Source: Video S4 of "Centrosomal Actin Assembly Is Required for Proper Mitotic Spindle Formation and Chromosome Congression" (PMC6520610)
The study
The authors image actin, microtubules and chromosomes in dividing, non-transformed mammalian cells (mouse NIH 3T3 fibroblasts and human RPE-1 epithelial cells), and test what actin does as cells enter mitosis.

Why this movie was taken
It is a close-up, at improved spatial and temporal resolution, of a single centrosome in a living NIH 3T3 cell during mitotic entry (prometaphase). No inhibitor is mentioned for this movie. Four panels: top left, microtubules (MTs, mCherry-β-tubulin); top right, endogenous actin (sAC, a shuttling anti-actin nanobody, or chromobody, that labels actin in cytoplasm and nucleus); bottom left, DNA (SiR-DNA). These three are inverted greyscale, so darker means more signal. Bottom right, merge: microtubules red, actin green, DNA magenta. Confocal imaging; 15 frames, with the printed clock running from 0.0 to 16.8 s (about 1.2 s per frame if evenly spaced). Scale bar 1.5 µm.

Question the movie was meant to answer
How is actin arranged around the centrosome relative to microtubules and chromosomes, and how do these arrangements change over seconds?

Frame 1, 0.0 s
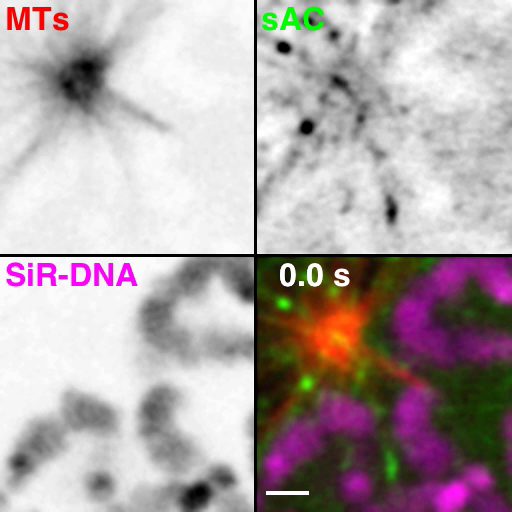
At mitotic entry, the centrosome matures into a spindle pole: its pericentriolar material recruits γ-tubulin complexes and nucleates many dynamic microtubules. Once the nuclear envelope breaks down, these can reach chromosomes and be captured at kinetochores. Actin is best known in mitosis for the rounded cortex, but in other cells filaments have also been reported at centrosomes and in the spindle. This movie asks whether actin around one pole is organised with the microtubules and chromosomes, and how fast it rearranges.

Here the centrosome is already an active aster. Tubulin is concentrated at its core, with microtubules radiating outward; a stout projection, probably a bundle, extends about 3 µm to the end of a condensed chromosome. It could be an early attachment, but no kinetochore marker is present to show that. The chromosomes are separate, curved bodies around the pole, not yet aligned, as expected in prometaphase.

Actin forms a sparser array: short streaks within the aster, a broken line leading out to a bright rod between chromosomes, and a fainter cable running beside microtubules on the aster's opposite flank. The rounder, compact actin foci could be patches on vesicles or filament bundles seen end-on. One frame cannot show whether any of this actin is growing or moving.

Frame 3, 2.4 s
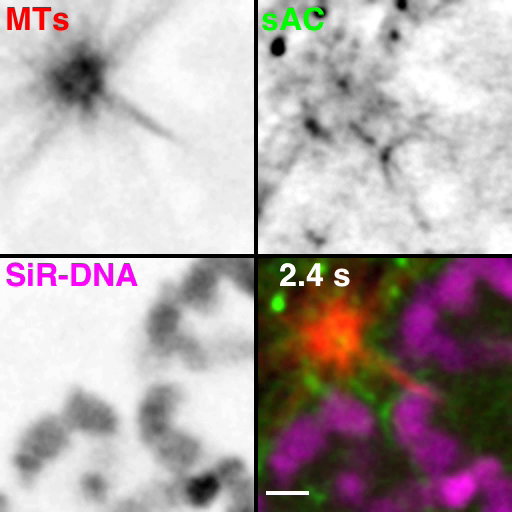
The actin around this pole reorganises within about a second, while the microtubule aster largely keeps its form. The bright actin rod between the chromosomes is gone by 1.2 s, and a new streak with a dense node appears about 2 µm nearer the pole. By 2.4 s this node joins several arms: one pointing to the aster, one running out between chromosomes, and one curving toward the microtubule bundle. Disassembly and new assembly could explain this, as could fast transport or filaments moving through the focal plane. The arms are micron-scale, so the junction need not be an Arp2/3 branch.

One compact focus beside the aster becomes an elongated streak, which favours filamentous actin over a vesicle there, and the nearby flank cable fades.

The microtubule bundle persists, perhaps slightly longer, and now reaches past the chromosome's end, weakening the case for end-on attachment. The main actin streak follows a separate path, so actin is not simply coating this bundle.

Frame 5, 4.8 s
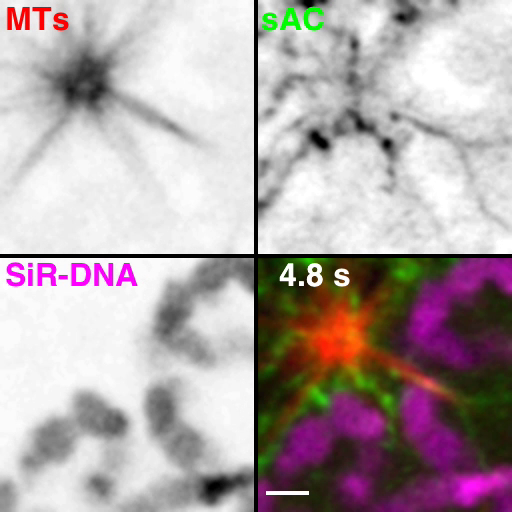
Actin now lines up with spindle microtubules and with chromosome borders. At 3.6 s faint actin segments already lie beyond the tip of the microtubule bundle; by 4.8 s they are part of a continuous thin cable. It tracks the outer part of the bundle, passes its tip, and forks, one branch skirting the far side of the chromosome. Actin therefore occupies this space before the labelled bundle reaches it. Crosslinkers or motors could couple the two, or both may simply share the gap between chromosomes. This refines my earlier note: actin follows the bundle at times. About 4 µm of cable within seconds suggests joined segments or filaments entering focus rather than growth from one end.

The node persists but loses its three-armed form, becoming part of a beaded arc between the pole and the nearest chromosome. The flank cable returns beside its microtubules.

The bundle lengthens by roughly 0.8 µm relative to the pole, nearly all of it by 3.6 s. The average, about 0.3 µm/s, is within the range of plus-end growth in other dividing mammalian cells (PMC13322201), but the single jump is faster. More aster arms also become distinct, so a small focus change may contribute. Chromosomes on both sides shift about 0.3 µm, broadly the same way as the pole, which looks like shared drift; nothing yet shows actin moving them.

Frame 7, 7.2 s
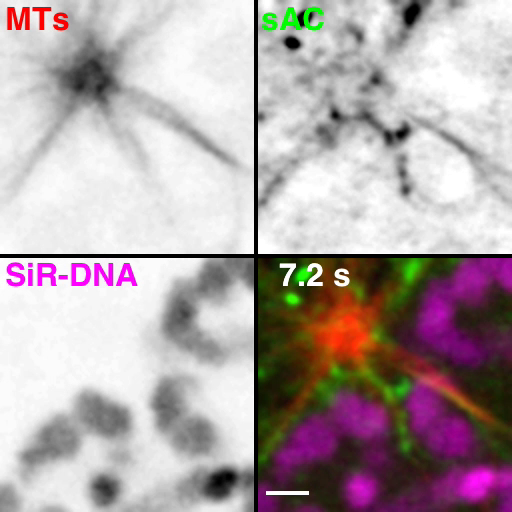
Actin now outlines much of one chromosome and closely tracks the longest microtubule bundle. The cable's outward branch, still present at 6.0 s, is gone by 7.2 s. One strand now stays with the bundle as far as its tip, while another leaves it and curves along the chromosome's far side. Beaded actin runs along the chromosome's other side and a faint arc continues below. Actin could be assembling or moving into the chromosome-free space, or tethering to the chromosome; exclusion by chromatin would give the same outline.

The beaded actin also roughly follows a second, weaker microtubule arm, so my earlier "separate path" applied only to the main bundle. Its node elongates at 6.0 s above two diverging strands, then resolves into two foci, consistent with remodelling of linked filaments.

The bundle gains about 1.5 µm relative to the pole, roughly 0.6 µm/s and about twice the rates commonly tracked for growing ends in other dividing cells (PMC13322201), so sliding or entry into focus probably contributes. It extends into space where actin already lay, though that order alone does not show guidance. Pole and chromosomes shift together slightly, while a more distant chromosome changes from elongated to rounded, probably by tilting. Actin-driven chromosome movement remains unshown.

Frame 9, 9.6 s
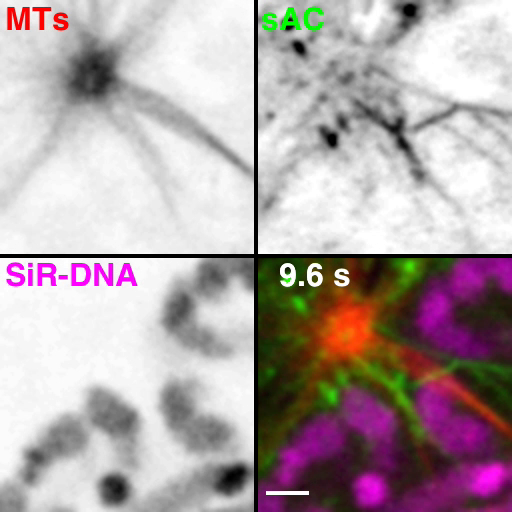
Actin switches its microtubule partners faster than the microtubules rearrange. At 8.4 s its straight cable closely matches the main bundle. By 9.6 s only faint parallel strands remain there, while a stronger cable starts at the actin on the second microtubule arm, crosses the main bundle obliquely and bends by about 35° in the gap between chromosomes. At its origin it makes roughly 60° with the strand arriving from the aster and nearly 90° with the strand continuing outward. This Y-shaped junction could be a branch, but crossing or crosslinked filaments would look alike. A thin strand from the aster meets the bend. The main bundle persists, so it does not need an aligned cable from second to second. Release and re-crosslinking, turnover, or filaments changing focal plane could explain the switch.

The beaded actin straightens along the second microtubule arm, and a thin strand continues outward as that arm becomes longer and clearer. The arm may be guiding actin, though a shared opening remains possible.

A compact focus farther from the spindle becomes hook-shaped at 8.4 s, perhaps actin partly wrapping a vesicle.

Chromosomes on the second arm's side shift by about 0.3-0.4 µm beside a nearly still pole, while the one across the main bundle moves less than 0.2 µm. Microtubule forces, actin or local flow could cause this; the movie does not separate them.

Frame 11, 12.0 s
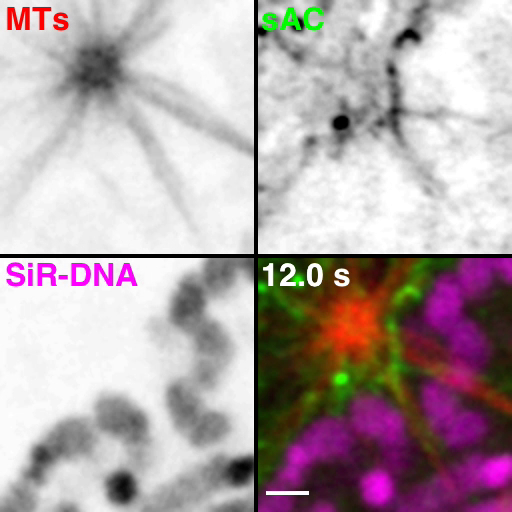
The pole's actin keeps a junction but changes which strands feed it. Until 10.8 s, the actin on the second microtubule arm forms two strands converging along the chromosome's edge, and the oblique cable still crosses the main bundle. By 12.0 s that strong, bent cable has given way to a thinner, fainter and straighter strand leading from the junction across the bundle. Its outer part follows nearly the same course, so it may be the old cable dimmed and straightened, or a new one. A beaded strand now skirts the aster, passes through the junction and continues close beside the second arm.

At the same step, DNA fills the gap between chromosomes through which the main bundle had passed, so the bundle and thin strand now overlap chromatin. A chromosome end would have to swing more than 1 µm in 1.2 s. The aster also shows more arms and faint DNA appears near the pole, so a focus change probably contributes. The rearrangement therefore cannot be read as pure actin turnover, nor the closed gap as chromosome movement.

The main bundle had already opened into two strands near the pole at 10.8 s, so it contains several microtubules or sub-bundles.

The compact actin beside the aster goes from paired foci to a cup to a round spot, and another becomes hooked, strengthening the idea of actin on vesicles, though no membrane is labelled.

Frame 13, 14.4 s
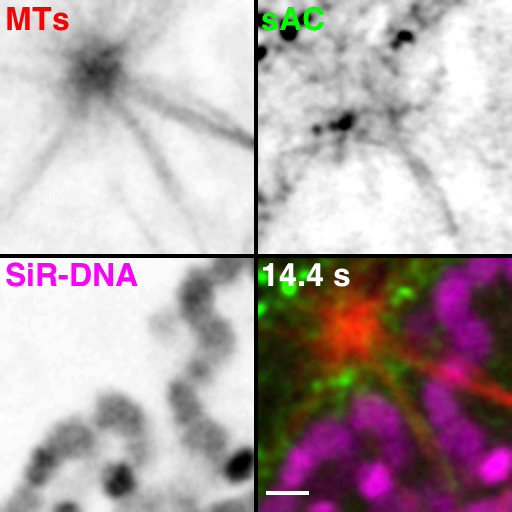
The pole's actin shifts from a multi-armed junction to one main track along the second microtubule arm. The strand skirting the aster fades by 13.2 s, and the thin strand crossing the main bundle weakens, then disappears. Meanwhile a thin extension along the second arm becomes a smooth, curved cable by 14.4 s, with a faint arc at its base following the neighbouring chromosome's edge. The cable reaches about 1.5 µm farther than at 12.0 s and bends with the arm, strengthening the case for coupling; their shared gap could still guide both. Strand joining or sliding is plausible, but an elongated chromosome fades nearby and a faint third microtubule arm becomes longer, so focus probably contributes.

The round actin spot elongates, then becomes a short row of foci. That weakens the single-vesicle reading from my earlier note; clustered vesicles or a beaded filament bundle would also fit. The main microtubule bundle persists without a matching actin cable, so the association remains selective and transient.

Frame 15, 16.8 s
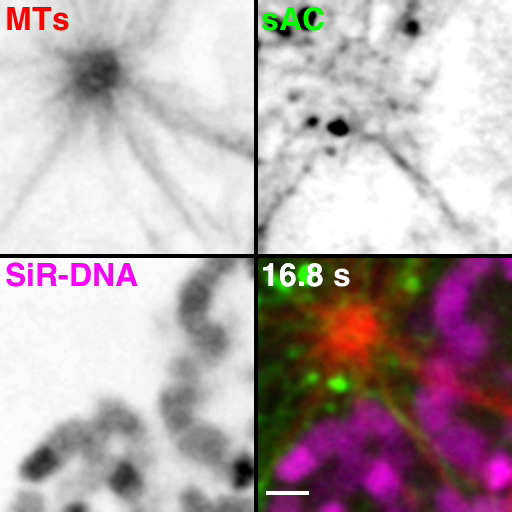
Actin is now arranged mainly along two microtubule arms that flank the chromosomes nearest the pole. The curved cable on the second arm becomes beaded at 15.6 s, then thinner and nearly straight by 16.8 s, still close beside the arm. Its base bends along the chromosome's edge toward the compact actin foci instead of entering the tubulin-rich core, so this actin may join the arm partway out and need not be nucleated at the centrosome. On the opposite flank, patchy actin resolves into a strand beside that microtubule arm and the chromosome's outer edge. Coupling to microtubules and confinement by chromatin therefore remain inseparable.

The main bundle fades by roughly 40%, while the second arm keeps its strength and appears split near its outer end by 16.8 s. Chromosome outlines also change, now forming a nearly continuous row across the main bundle, so focus again contributes. The foci merge and separate again, leaving their identity open.

Over 16.8 s, actin repeatedly changes microtubule partners around a persistent aster. A role in moving chromosomes is untested here.

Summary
During prometaphase, the centrosome nucleates microtubules that spread among unaligned chromosomes. In this cell, a sparse actin network surrounds the aster and reorganises faster than the aster does. At 0.0 s it consists of short streaks, a broken line and compact foci; by 2.4 s a multi-armed node has appeared. At 4.8 s a thin cable follows the main microtubule bundle and forks beyond its tip, and by 7.2 s actin outlines much of one chromosome. At 9.6 s a bent cable springs from actin on a second arm and crosses the main bundle. By 12.0 s it has given way to a thinner, straighter strand, and another strand skirting the aster continues along the second arm. At 14.4–16.8 s actin lies mainly along the second arm, with another strand on the opposite flank. Meanwhile the main bundle lengthens by about 2.3 µm from 2.4 to 7.2 s, extends out of view and persists; from 12.0 s chromatin overlaps it where there had been a gap. Crosslinkers, motors and filament turnover could produce this selective, changing association, but focus changes contribute, especially around 12.0 s.

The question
The movie answers the question partly. It shows thin actin cables and foci around the centrosome; a streak sometimes crosses the tubulin-rich core (0.0 s), but actin is not consistently concentrated there. Some cables run beside microtubules (4.8–8.4, 14.4 and 16.8 s), one crosses them (9.6 s), and others border chromosomes (7.2 and 16.8 s). Chromosome interiors contain little actin, and their rims are not enriched overall, so exclusion by chromatin may explain part of the outlining. Actin lies ahead of the main bundle's tip at 3.6–6.0 s, before the bundle extends into that space. Within one or two frames, cables appear, disappear or switch partners, while the aster persists. The movie does not show whether actin binds microtubules or guides them or merely shares chromosome-free gaps, nor whether filaments polymerise, slide or move through focus. No actin perturbation or kinetochore marker tests function, and one centrosome cannot show how general this is.

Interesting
1. A cable leaves the second-arm actin at about 60° to the incoming strand and nearly 90° to the outgoing one, then bends by about 35° across the main bundle (9.6 s). It could be a branch, or crosslinked cables under tension. The shape is clear, but both causes are guesses. Arp2/3 labelling with acute inhibition would test branching; laser-cutting a segment and watching for recoil would test tension.

2. The second-arm cable bends toward peripheral foci instead of entering the centrosomal core (16.8 s), suggesting actin may assemble away from the centrosome and join microtubules later. I am moderately sure of the geometry but unsure of the origin. Fast volumetric imaging with formin and Arp2/3 markers, plus acute inhibition of each, would test it.

3. Compact actin becomes hooked (8.4 and 12.0 s), and foci beside the aster pass through cup, round and clustered forms (10.8–16.8 s). Actin may be wrapping vesicles, though a bundle tilting through focus would also fit, so confidence is low. Co-imaging endosomal, Golgi and mitochondrial membranes, or correlative electron microscopy, would test it.

